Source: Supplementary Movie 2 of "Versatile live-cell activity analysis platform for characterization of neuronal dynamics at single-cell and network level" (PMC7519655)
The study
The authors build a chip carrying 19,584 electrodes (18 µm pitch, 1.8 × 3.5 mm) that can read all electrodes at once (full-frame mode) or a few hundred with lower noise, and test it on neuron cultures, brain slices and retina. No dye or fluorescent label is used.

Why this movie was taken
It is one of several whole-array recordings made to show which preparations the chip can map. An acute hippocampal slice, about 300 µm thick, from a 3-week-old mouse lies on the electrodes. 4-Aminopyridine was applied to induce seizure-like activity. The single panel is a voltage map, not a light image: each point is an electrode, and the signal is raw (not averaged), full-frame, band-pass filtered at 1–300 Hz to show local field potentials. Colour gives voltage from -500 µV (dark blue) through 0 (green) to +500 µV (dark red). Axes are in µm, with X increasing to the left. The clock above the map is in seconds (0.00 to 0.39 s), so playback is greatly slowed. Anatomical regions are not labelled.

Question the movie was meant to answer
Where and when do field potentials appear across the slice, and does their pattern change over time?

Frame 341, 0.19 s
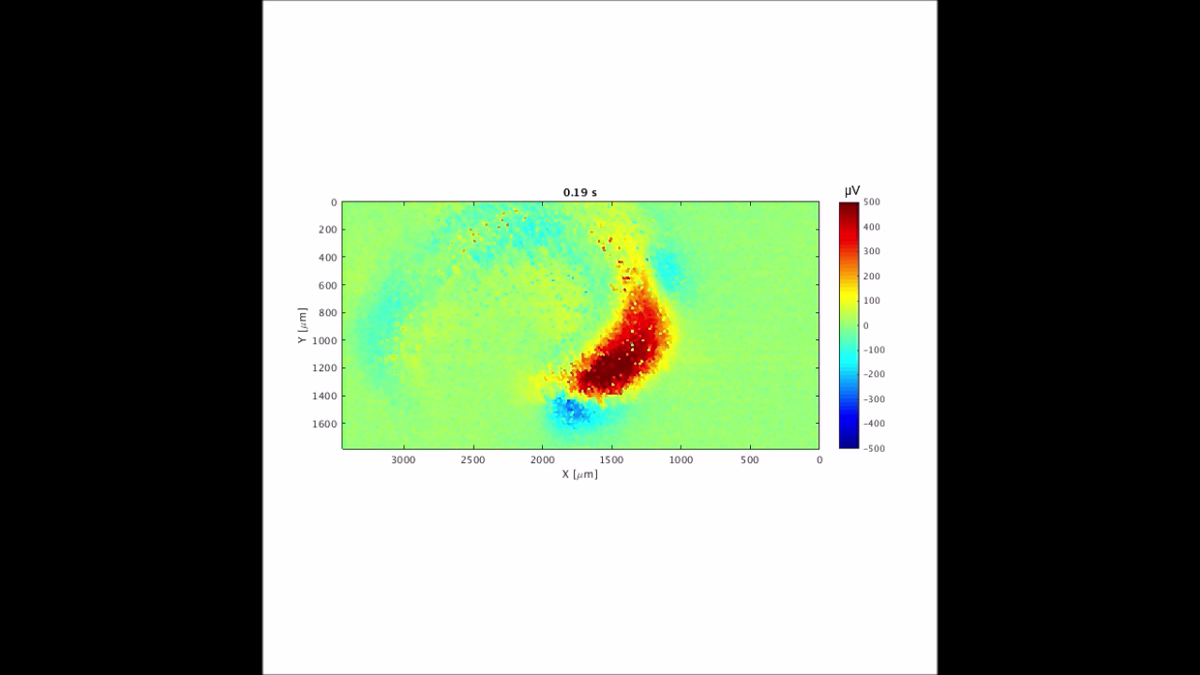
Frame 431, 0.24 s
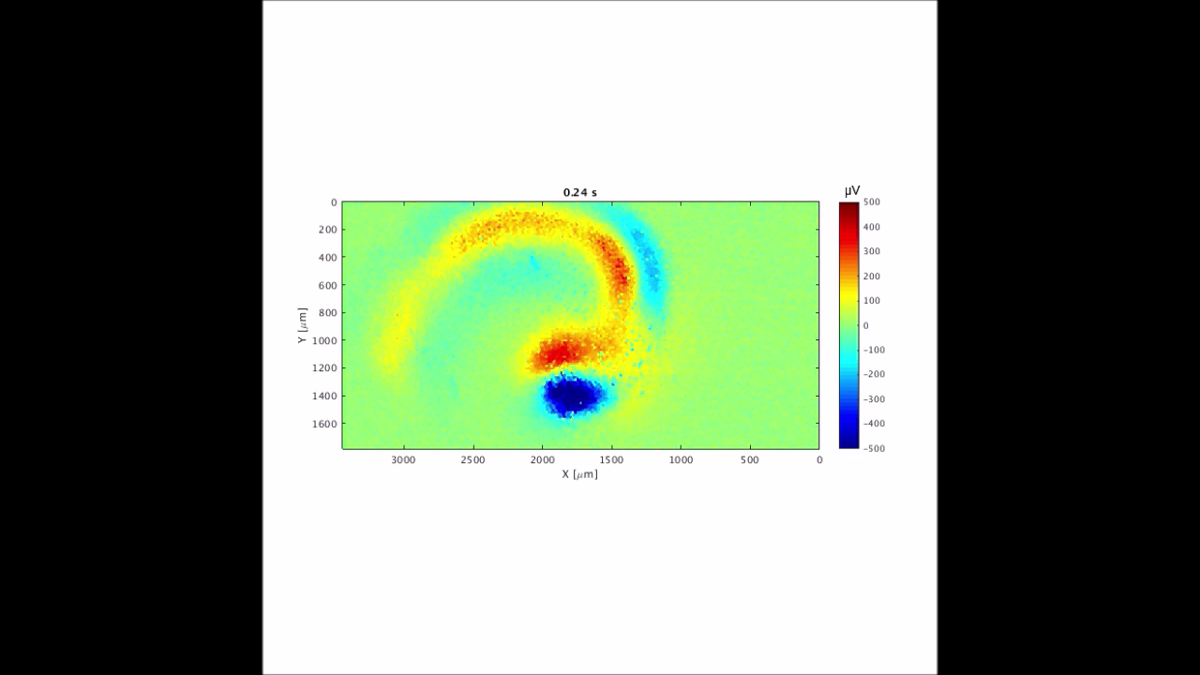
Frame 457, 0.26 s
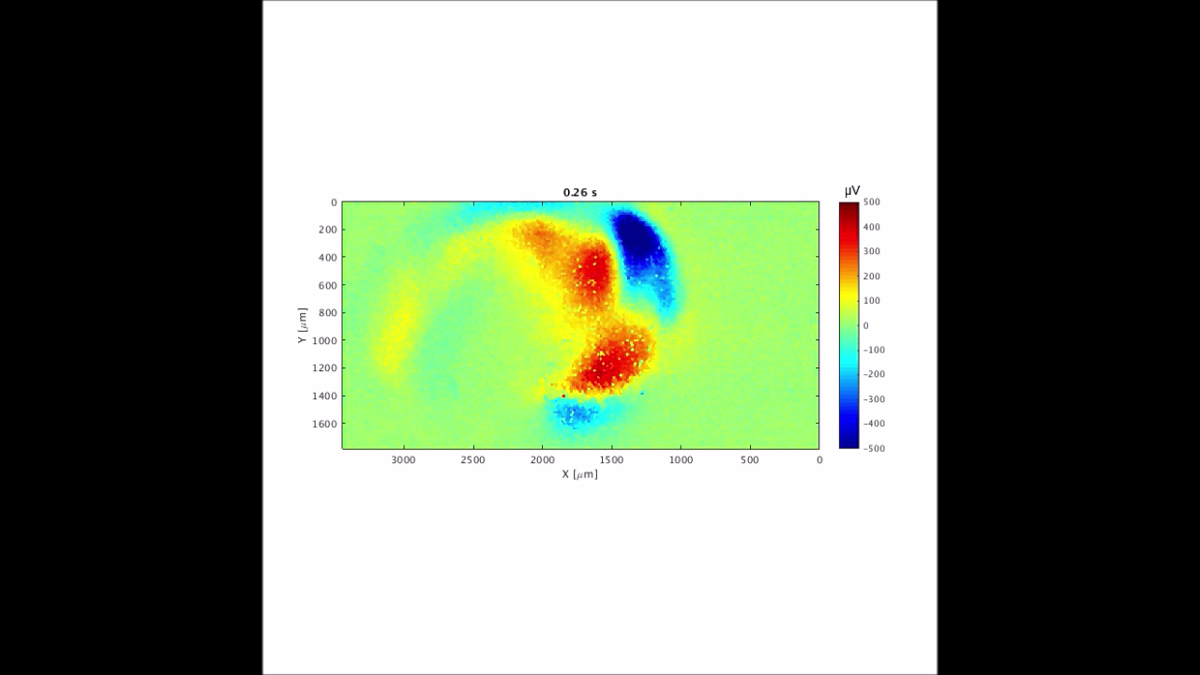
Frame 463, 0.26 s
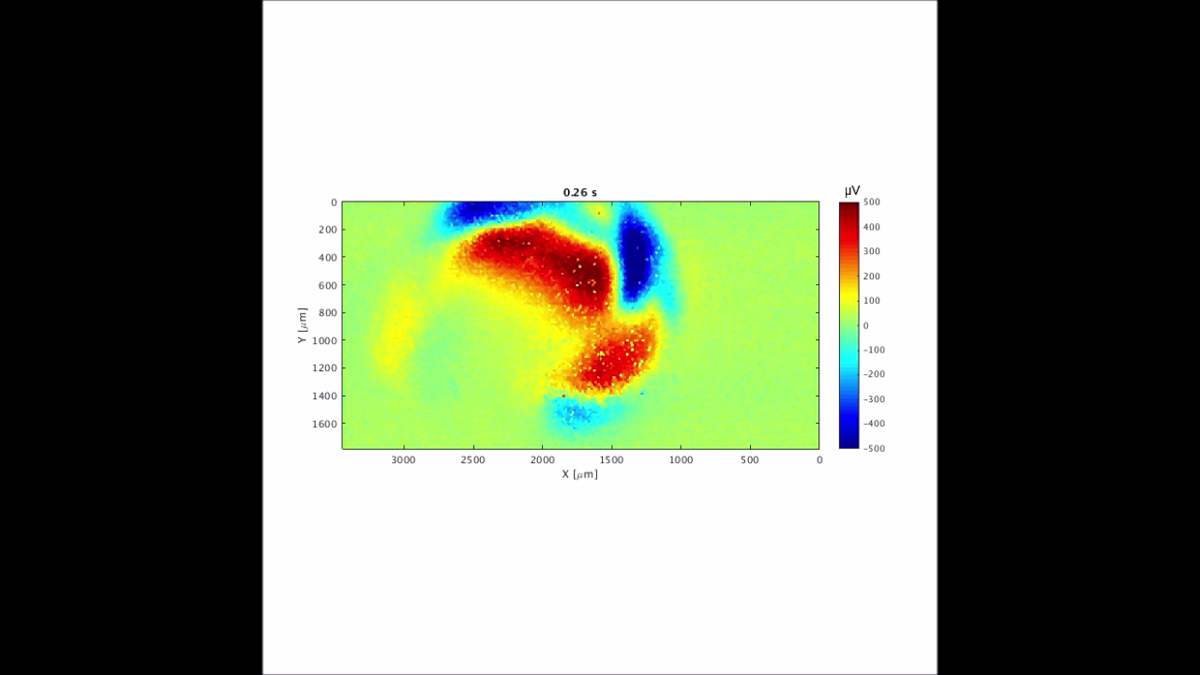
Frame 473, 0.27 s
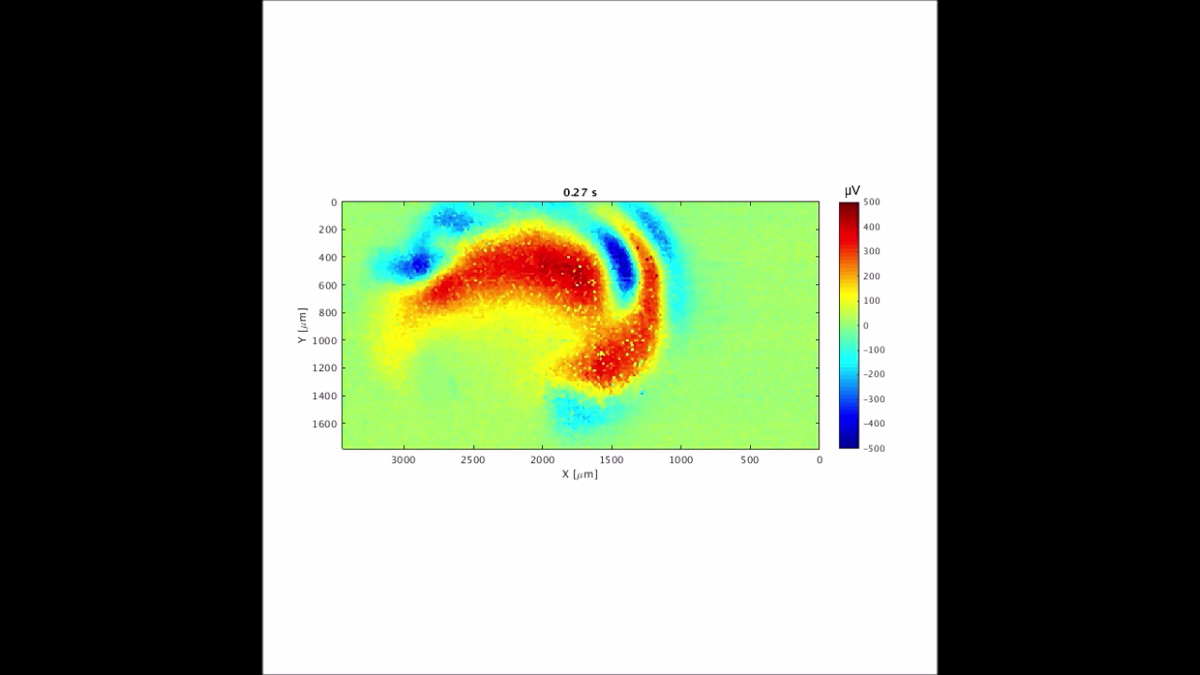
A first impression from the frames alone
The leading site switches: the bend leads the first discharge, but the hilar end, last to engage then, leads the second about 0.1 s later. Seen: in the first discharge the bend dominates and the hilar patch passes -500 µV and reverses layers later. From about 0.20 s the hilar outer sink deepens in place, while the rest of the arc is in its inverted post-discharge state. It widens near 0.24-0.25 s, and the bend's sink follows at about 0.26 s. Known: recurrent CA3 networks can start discharges at more than one site, and after-discharges can follow a first burst. Inference: the last tissue engaged in CA3 escapes the post-discharge depression first, or it receives its own drive from the dentate or hilus. The choice of starting point within one event would then depend on recent history. Only two discharges are shown.

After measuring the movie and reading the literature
Second seizure burst starts at other CA3 end
In one pair of bursts in one drug-treated hippocampal slice (1 of 1 pair available), the first burst started at the bend of CA3 and reached the end near the dentate gyrus about 8 ms later, and about a tenth of a second afterwards the second burst started at that end and reached the bend 4 to 14 ms later.

This is one pair of discharges in one slice. The tests that would establish a cause (many doublets, a cut between dentate and CA3, unclipped voltages) cannot be run from this movie, and the one check on the proposed trigger went against it.

The change of direction itself is real. With colours converted back to voltage, the first discharge begins at the bend of CA3, with a sink near 123 ms, reaches the hilar end at 128-131 ms and CA1 near 140 ms. In the second, the hilar patch accelerates from about 238 ms, the layer reversal climbs CA3, and the outer bend fires at 258-261 ms. Comparing every valid pair of hilar and bend map points, the hilar end was never first in discharge 1 and always first in discharge 2. The hilar centre is clipped, so this rests on its edge and inner layer. Two results narrow the lead: an inner band of the bend and the CA1 top begin changing at about 248-255 ms, before the outer bend. The hilar lead is then 4-10 ms, not 14.

The interpretation is weaker. The slow hilar negativity from 0.20 s is a usual after-potential, not the start of a discharge. It returns after the second discharge without a third, and follows each of three events in Fig. 3c with no visible second burst. Only the late acceleration belongs to the second discharge. 'Last engaged, first recovered' does not fit either: the hilar end fires only 5-8 ms after the bend, the second discharge comes about 115 ms later, and proximal CA3 is the slowest part to relax. I favour an after-discharge from proximal CA3 or adjoining hilus, but this is inference. Mossy-fibre drive under 4-AP (PMC11256220) and chance alternation of two generators remain open.

The paper reports only CA3-to-CA1 travel. Its supplementary figures show no slice. Both directions are known elsewhere: CA3a outward to CA3c and CA1, and dentate through CA3c to CA1 in entorhinal slices (PMC3960561); and events of differing origin under 4-AP on a dense array (PMC3496908). What remains new is both directions in one doublet a tenth of a second apart. Region names are inferred from field shape. It is a well-resolved single example of known variability, and says nothing yet about whether recent history chooses the starting point.

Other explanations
1. Last-engaged tissue recovers first (first reader): about 5%. The hilar end is engaged only about 5-8 ms after the bend, against an interval of about 115 ms, and proximal CA3 is slowest to relax.
2. Separate dentate or hilar drive to CA3c, or input from outside the array: about 22%. For: earliest site is the most hilar tip; 4-AP evokes ectopic mossy-fibre bursts (PMC11256220). Against: no separate dentate field is obvious by eye, but weak firing would be missed. Not tested.
3. Chance alternation of two generators: about 13%. One pair cannot exclude it; Fig. 3c shows amplitude maxima at both bend and hilar end.
4. Display or filter artefact: about 2%. A common-mode or filter effect would not reverse a spatial sequence; the order holds in all valid point pairs and in current-source estimates. Off-slice signal stays below about 35 µV. The 1 Hz high-pass may shape the slow after-potential.
5. Re-entry round a loop: about 3%. The patch deepens in place between about 217 and 238 ms with no moving front.

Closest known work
NEAREST: PMC3960561 (opened in passages): mouse slices, low Mg2+, n = 5. Interictal discharges start in CA3a and spread to both CA3c and CA1 at about 183 mm/s; ictal discharges in combined entorhinal slices appear first in dentate and run CA3c-CA3b-CA3a-CA1. Same: both travel directions. Differs: separate event types, and the reverse route needs entorhinal cortex.
PMC3496908 (opened in passages): 4096-electrode array, 4-AP mouse slices. Events from CA3 to hilus then CA1, and events mapped dentate-hilus-CA3-CA1 (hilus-CA3 78 or 24 mm/s). Same: drug, method, variable origin. Differs: between events.
PMC11256220 (opened in passages): 4-AP causes ectopic mossy-fibre bursts, abolished by cutting dentate from CA3. Possible trigger; no field map.
PMC8813051 (abstract only): human interictal discharges as bidirectional travelling waves. Analogy only.
LEFT AS NEW: both directions in one doublet about 0.1 s apart, in 1 example. Older slice papers outside PMC were not searchable, so absence from print is weak.

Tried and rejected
Clipping as cause of the order: rejected using the unclipped inner layer and edge, and edge current-source estimates. Bend leading discharge 2: rejected in 100% of valid point pairs; the single 40 µV crossing at 240.8 ms under one baseline vanished at 80 µV. CA1 or inner bend leading: not supported, but their early changes at 248-255 ms shorten the hilar lead. Frame duplication: regular, does not affect order. Slow hilar sink as a unique warning sign: rejected; it recurs without a further discharge, and after-state maps correlate at r = 0.79. Fixed-threshold latency at (1200,700) in discharge 2 is unreliable at 100 µV or more, so slope timing was used. My first crop missed the right half of the array and was redone.

